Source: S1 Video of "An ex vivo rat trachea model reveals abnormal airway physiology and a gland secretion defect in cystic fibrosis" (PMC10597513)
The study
The authors culture rat tracheae outside the body, cut open lengthwise and pinned flat on a gelatin sponge soaked in medium, as a model for airway and mucus physiology in cystic fibrosis. They use wild-type and CFTR-/- Sprague-Dawley rats, at least 6 months old.

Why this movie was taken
It belongs to a series imaging the same explanted trachea at days 5, 9, 14 and 21; this is day 5, after the initial equilibration period. The series used both genotypes; which one is shown here is not stated. It is a single-panel, cross-sectional micro-optical coherence tomography (µOCT) view of the tracheal wall, with no dye or label: grey level reports reflected light, brighter meaning more reflective. The paper's figure from this series marks cilia, epithelium, lamina propria and submucosa, but nothing is labelled in this movie. Acquisition is stated as 40 frames per second, so 151 frames would be about 3.8 s if none were dropped. No clock or scale bar is printed.

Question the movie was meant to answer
What is the state of the tissue layers and of ciliary activity along the surface at this time in culture?

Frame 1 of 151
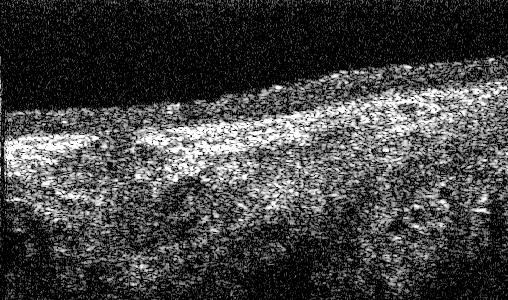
The explanted rat trachea still has an orderly wall at day 5, with its epithelium lying as a continuous, even, moderately scattering sheet over a much brighter lamina propria, where dense collagen and elastin probably scatter the most light. Deeper, the submucosa is patchier, and its signal fades partly because light is lost with depth.

In rat airway generally, ciliated, secretory and basal cells share this epithelium. Cilia beat in coordinated waves within a thin periciliary liquid and carry mucus toward the larynx, while CFTR passes chloride and bicarbonate to hydrate the surface and let mucins unfold. Losing CFTR can thicken mucus and slow its transport even where cilia still beat. The movie tests whether the layers and ciliary activity survive in culture; rodent cilia often beat at around 10 Hz or more, which 40 frames per second can sample.

Bright points stud the luminal edge, perhaps ciliary tufts or the apical surface, but one frame cannot show beating. No distinct mucus layer stands above the cells, though a thin or clear film could go unseen. At one place the lamina propria band breaks while the epithelium continues over it, possibly where a gland duct or vessel crosses; a local matrix gap is also possible.

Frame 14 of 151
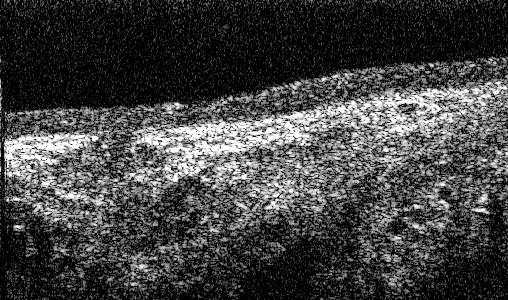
Cilia are probably beating along the luminal edge: over about a third of a second, bright points there come and go in place while the wall beneath holds still. The clearest, on the sloping part of the epithelium, is strong at the start, fades, returns brightly late in the interval and is gone again by this frame. A neighbouring patch farther down the slope varies in strength but stays in position.

A ciliary tuft would scatter light differently as its axonemes swing through the power and recovery strokes, driven by dynein and ATP. The lamina propria, its gap and the fixed reflectors below do not shift, which argues against movement of the whole explant. Speckle fluctuation or small debris touching the surface could still contribute, and these few moments give no beat frequency. No material is seen travelling along the surface, so mucus transport remains untested here.

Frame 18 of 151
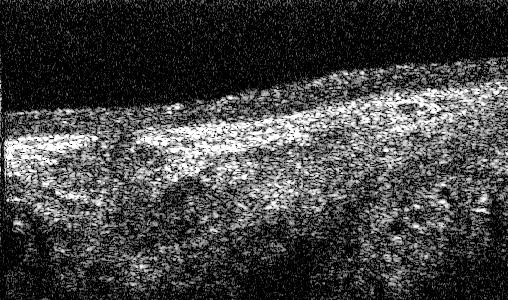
The cilia are probably still beating, but the flash has changed place: over about a tenth of a second the slope point wavers weakly and ends sunk into the epithelium, while a compact glint lights the luminal edge farther down, between it and the lower patch. That second place also lit briefly about six frames earlier, so it is more likely a tuft of its own than the same reflector displaced. The lower patch never vanishes but keeps changing shape and strength. A patch that stays lit may be a tuft that always leaves some axonemes facing the beam, or a non-ciliary reflector at the apical surface.

Four frame steps cover only about one cycle of a 10 Hz beat and less of a slower one, so no frequency follows from this stretch alone. Some grain deep in the wall also fluctuates, so speckle remains a real alternative. The epithelium and lamina propria stay put, and nothing travels along the surface, leaving transport unresolved.

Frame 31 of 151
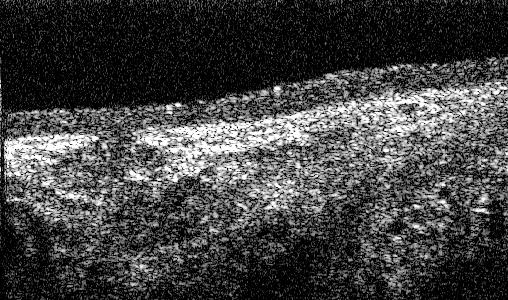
The cilia are probably still beating at fixed sites, because over about a third of a second the luminal edge keeps brightening in the same places. The point on the slope is modest at first, flares, sinks almost into the epithelium, then recovers to a compact bright spot by this frame. The patch farther down also weakens partway through, nearly fading, before returning brighter and in a changed shape, so it is less steady than I suggested earlier. Both sites are weak at one shared moment, but that single coincidence cannot establish a coordinated wave.

Beneath the lamina propria gap, a cluster of grains brightens, fades and brightens again, about ten frames from peak to peak. It has now peaked four times since the start at nearly that spacing, nominally about 4 Hz, while the bright matrix beside it changes little. Chance speckle would not be expected to keep time like this. An explant has no circulation to pulse a vessel, so cilia in a gland duct or duct mouth are a reasonable guess. No mucus strand or particle moves along the surface, so clearance remains untested.

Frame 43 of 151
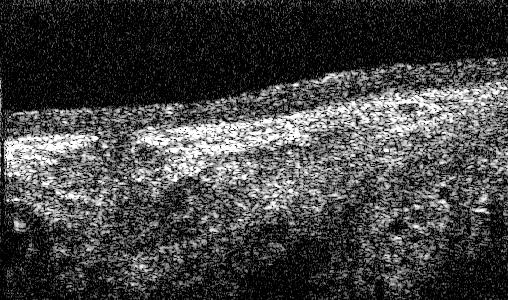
The cilia probably keep beating, and the slope point now begins to show a rhythm. It stays lit at first, sinks midway, recovers and ends nearly merged with the epithelium. Its strongest flashes so far are about 13 frames apart, nominally 3 Hz, with a weaker flash sometimes between them. The patch farther down stays strong at first, breaks up midway, returns and then dims. The two sites again weaken together midway and at the end, but two coincidences do not establish a coordinated wave.

Part of the lower patch lies just inside the epithelium and outlasts the surface glint, so some of it is probably a cell body or apical reflector rather than cilia. The grains beneath the lamina propria gap fade and return about ten frames after their last peak, again nominally 4 Hz, which favours a beating structure there over chance speckle; cilia in a gland duct are a guess. Deep flicker is therefore not simply a sign against ciliary beating. The layers hold their positions, and nothing is carried along the surface.

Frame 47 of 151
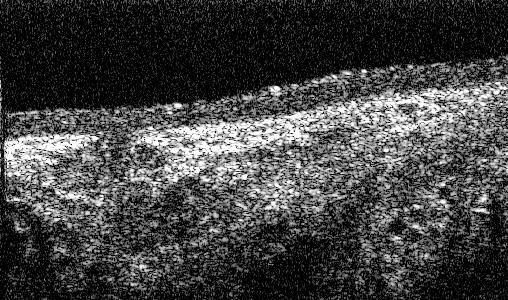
The cilia are probably still beating, and over this tenth of a second the surface separates more clearly from what lies beneath it. At the lower patch, a glint appears on the luminal face partway through and stays lit through this frame, while a smaller grain just inside the epithelium persists below it. That supports reading the inner grain as a cell body or apical reflector and the outer glint as a possible ciliary tuft.

The point on the slope varies, then ends as a compact bright spot slightly proud of the cells, as upright axonemes might appear. A glint lasting about three frames is long for one phase of a fast beat, so slow beating, undersampling or speckle all remain possible.

Farther up the slope, brightness shifts between neighbouring surface points, but no single particle can be followed, so this is not evidence of transport. The lamina propria holds still, while a deep submucosal grain fades, so flicker is still not unique to the surface.

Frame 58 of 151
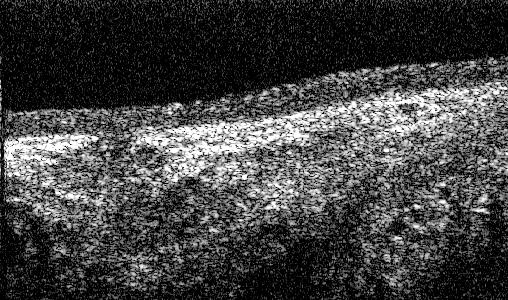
The cilia very probably go on beating at fixed sites: the slope point's glint sinks almost into the epithelium, rebuilds to a compact bright spot in the same place, then fades again by this frame. These bright moments fall about seven frames apart, nominally near 6 Hz. Its strongest flashes since the start have come about every 13 frames, nominally 3 Hz, so this repeat may be two flashes within one cycle, perhaps as the tuft crosses the beam on its power and recovery strokes. A true 6 Hz beat of uneven strength would look similar.

The lower patch is brightest partway through, when the slope point is weak, then splits into several grains and dims. The grain just inside the epithelium stays nearly constant while the surface glint swells and shrinks above it, which supports a fixed cell-body or apical reflector below a changing surface structure. Two sites cannot establish a metachronal wave.

The epithelium and lamina propria hold their positions, and no material is carried along the surface.

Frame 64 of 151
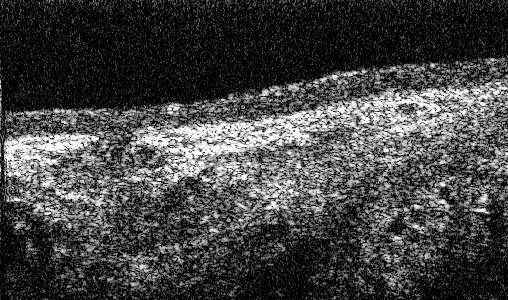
The cilia very probably keep beating at fixed sites. The point on the slope recovers at once to a compact glint, sinks into the epithelial edge midway, then flares again in the same place and starts to weaken by this frame. The first flare comes about 13 frames after the last strong one, keeping the slow rhythm of nominally 3 Hz. The second follows only three or four frames later, so this tuft brightens more than once per cycle. A bundle of axonemes sweeping through the beam, bending differently on its power and recovery strokes, could do this; two neighbouring tufts blurred together could as well.

The lower patch never goes dark this time; it flattens along the luminal face, then gathers into stacked grains, as a changing structure above a reflective cell apex might. It does not follow the slope point, so coordination stays unproven. The epithelium and lamina propria remain in place, and no mucus is seen moving along the surface.

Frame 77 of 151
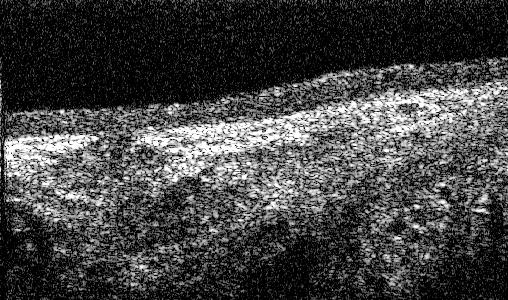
The cilia are very probably still beating, and the flicker involves more of the luminal edge than the two sites followed so far. Between the lower patch and the slope point, a compact glint stands slightly proud of the epithelium early in the interval and is gone within about three frames. The same place had lit twice in the preceding half second, each about a quarter of a second apart, nominally 4 Hz. That favours an anchored tuft over a passing particle. Later, the crest of the slope brightens briefly. Ciliated cells spread along the epithelium, each with its own timing, would give scattered flashes like these.

The lower patch weakens and flattens, then brightens at the luminal face and ends as stacked grains much like those at the start. The slope point sinks into the epithelium early, flares strongly and then dims by this frame; the flare comes about 13 frames after its last strong one, while the lower patch keeps no fixed relation to it.

The layers hold still, and no flash can be followed along the surface as transport.

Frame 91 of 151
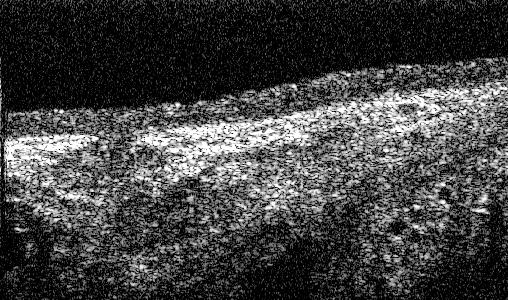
The cilia keep beating at anchored sites, very probably, and the slope point now keeps recognisable time. It flares early, again midway, holds for several frames, then fades as a compact glint lights the luminal edge a short way farther up. Its midway flare comes about 13 frames after its last strong one, with a lesser flash halfway between, nominally 3 Hz with a 6 Hz component. The neighbour is probably an adjacent tuft at a different stroke phase; one handover is not a metachronal wave.

The stretch between the slope point and the lower patch lights again early on, about a quarter of a second after its last flash, which fits a tuft there beating near 4 Hz. Tufts so close together therefore do not share one rate. The lower patch flattens along the luminal face, gathers into a glint slightly proud of the cells, then weakens by this frame, with grains still lying just inside the epithelium.

The grains beneath the lamina propria gap also rise and fall near 4 Hz. The layers hold their positions, and no mucus is seen moving.

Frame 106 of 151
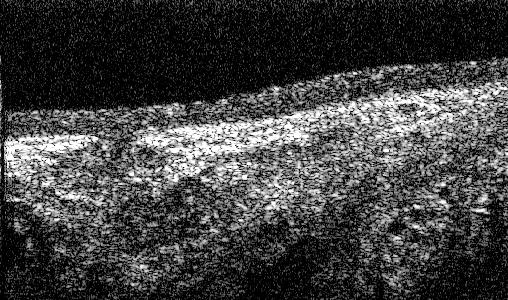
The cilia are very probably still beating, but the lower patch does not show it well. It is lit at the luminal face for about a quarter of a second, changing from a compact glint to a paired one, then sinks into the epithelium by this frame, and it has kept no single narrow rhythm so far. Its reflectivity probably comes partly from something slower than a stroke, such as the cell apex or a bit of adherent mucus.

On the slope, the original point flares early, midway and again late, about six frames apart, before ending modestly lit. That keeps its rhythm of nominally 3 Hz with a second flash in each cycle. The farther-up glint fades and briefly returns in its own place, which favours neighbouring anchored sites over the drifting particle I left open in the last handover. The slope's crest stays bright for a few frames midway, as it did earlier.

The epithelium, lamina propria and its gap hold their positions, and no mucus is carried past.

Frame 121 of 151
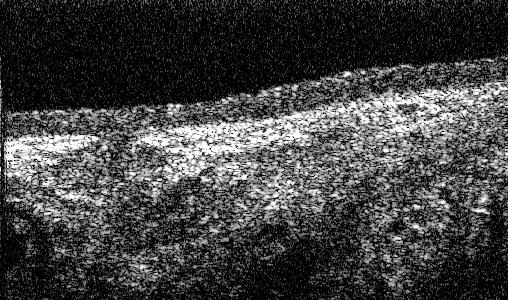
The cilia are very probably still beating, and the upper slope now shows the repeated flicker previously limited to a few sites. The luminal edge near the slope's crest stays lit in slightly different places for roughly a tenth of a second, dims while the original slope point brightens, then regains a compact glint by this frame. Neighbouring ciliated cells at different stroke phases would alternate like this. Over the record so far the crest region repeats at a nominal 3 to 4 Hz, so it is one more anchored rhythm rather than chance speckle. Brightness passes down the slope and then back up, which argues against one particle being carried steadily in one direction.

The lower patch recovers at once from its last fade, flattens along the luminal face, then gathers into stacked grains, still without a clear rhythm of its own. Grains beneath the lamina propria gap fade, rebuild and fade again, continuing their near-4 Hz pulsing. The tissue layers stay intact and in place, with no visible mucus transport.

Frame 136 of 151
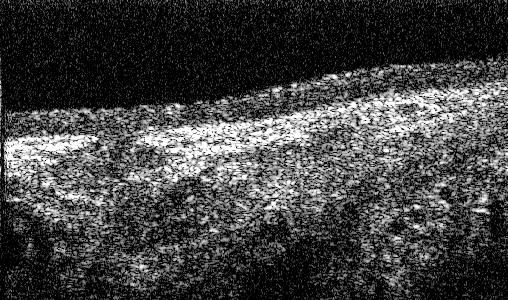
The cilia very probably continue beating at anchored sites, now with the slope point and the upper slope brightening together. Both are weak early in the interval, recover partly, fade again and are lit by this frame, while the lower patch has sunk. The previous stretch showed these two sites alternating. Their nominal rates so far differ slightly, about 3 Hz at the slope point and 3 to 4 Hz higher up, so they would drift in and out of step without any fixed coordination, and no metachronal wave follows.

The lower patch gathers from stacked grains into a glint slightly proud of the cells and stays lit for about a quarter of a second, briefly with a second glint beside it. This repeats its earlier long bright spell, so part of its signal probably comes from something slower than a stroke, such as the cell apex or adherent mucus.

The grains beneath the lamina propria gap brighten, fade and brighten again over about a quarter of a second, as they have done throughout. The layers stay intact, and no material travels along the surface.

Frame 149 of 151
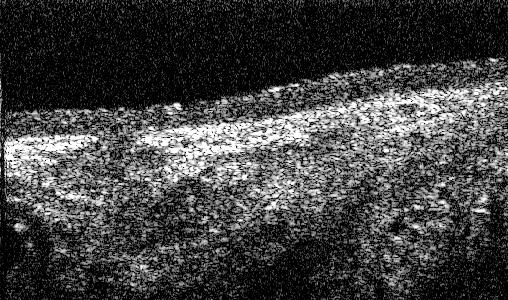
The cilia very probably keep beating to the end, and the strongest pulsing lies below them. Grains beneath the lamina propria gap fade, rebuild to a bright cluster and fade again within about a third of a second, while the bright matrix beside them holds still. This cluster has pulsed at a nominal 3.8 Hz since the start, within the range of the tufts on the surface. Chance speckle would not keep such time, and an explant has no blood flow to drive a vessel. Cilia lining a gland duct or duct mouth are the best guess; ciliated ducts are known in mouse submucosal glands (PMC3968161).

At the surface, the lower patch regains a compact glint by this frame, the slope point ends as a short lit stretch, and brief flashes appear near the crest.

By the end of this day 5 recording, the epithelium is continuous and the layers are intact. Many stretches of the luminal edge repeat at nominal rates of about 3 to 6 Hz, each in its own place, so ciliary activity is well supported. Mucus transport is not seen, and nothing here reveals the genotype.

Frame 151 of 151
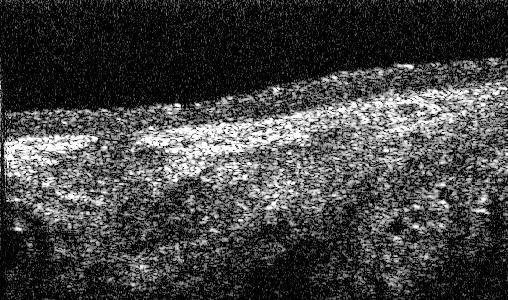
The cilia are very probably still beating as the recording ends, with the luminal brightness shifting toward the crest of the slope within about a twentieth of a second, only about a sixth of a cycle at the 3 to 4 Hz common here. The slope point's short lit stretch breaks up, the edge farther up brightens for one frame, and a compact glint then flares near the crest while the slope point relights in its old place. Neighbouring tufts reaching their reflective phase in turn could look like this, but one upslope sequence is not a metachronal wave. The crest site was already faintly lit at the start, which argues against a single particle travelling there.

The lower patch keeps its compact glint, dimming only slightly. The lamina propria and its gap hold still, so the wall is not visibly moving. The last frames leave the day 5 reading unchanged: intact layers, ciliary beating at nominal rates of about 3 to 6 Hz, and no visible mucus transport.

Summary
The rat trachea keeps an orderly wall through this nominal 3.8 s recording at day 5. Its epithelium stays a continuous sheet over a bright, probably collagen- and elastin-rich lamina propria, above a patchier submucosa, and no layer visibly shifts. In rat airway generally, dynein-driven cilia carry mucus over a liquid layer that CFTR helps hydrate.

Here the luminal edge flickers rhythmically at fixed sites from start to end, very probably as ciliary tufts swing through their strokes. Rates differ from place to place, mostly a nominal 3 to 4.5 Hz and near 6 Hz at a few sites. The slope point flares most strongly about every 13 frames, near 3 Hz, often with a second flash halfway. A site between it and the lower patch repeats near 4.2 Hz, and one higher on the slope near 3.8 Hz with clear harmonics. The lower patch stays lit for about a quarter of a second by 2.6 s and again by 3.4 s, without a clear rhythm. Grains beneath the lamina propria gap pulse near 3.8 Hz throughout. Nothing was carried along the surface.

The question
The movie answers most of this. The tissue layers are clear: epithelium, lamina propria and submucosa are present and unchanged in position in frames 1, 64 and 151, apart from a creep of less than one pixel, with one standing gap in the lamina propria. That shows preserved layering, not cell health or barrier function.

Ciliary activity is well supported, although individual cilia are not resolved. Narrow rhythms, several with harmonics, recur along the luminal edge and persist through the recording, while the lumen has none. The wall as a whole trembles by about a tenth of a pixel near 4.7 and 6.7 Hz, too little to make the flashes, but it makes nearby surface rates less certain. If the stated 40 frames per second holds, the rates are slower than the 10 Hz or so often quoted for airway; aliasing would require true rates above 30 Hz, which is unlikely. No metachronal wave or mucus transport can be read, one movie cannot show change since explantation, and the genotype remains unknown.

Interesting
1. The lamina propria breaks at one place beneath intact epithelium, and the grains under the gap pulse about every ten frames. Cilia in a gland duct could do this; circulation is absent, and chance speckle would not keep time. I am confident of the rhythm, moderately of the duct. The series' day 9 movie shows an open, dark space beneath a similar gap with a flickering lining. Human ducts carry ciliated cells, whereas the cuboidal ducts of pigs lack them (PMC8794846), so adjacent planes and acetylated-tubulin staining in rat would test this.

2. The lower patch outlasts a stroke, above a nearly steady grain just inside the epithelium. A reflective apex with adherent mucus or a tuft over it could do this. My confidence is low to moderate. Faster imaging, gentle washing and acetylated-tubulin and mucin staining at the same site could test it.

3. Neighbouring sites keep different rates, so they drift in and out of step. Independently paced ciliated cells could do this, perhaps slowed by temperature or culture; the cause is a guess. Faster imaging at controlled temperature, with phase compared between sites, would show whether cells coordinate locally.

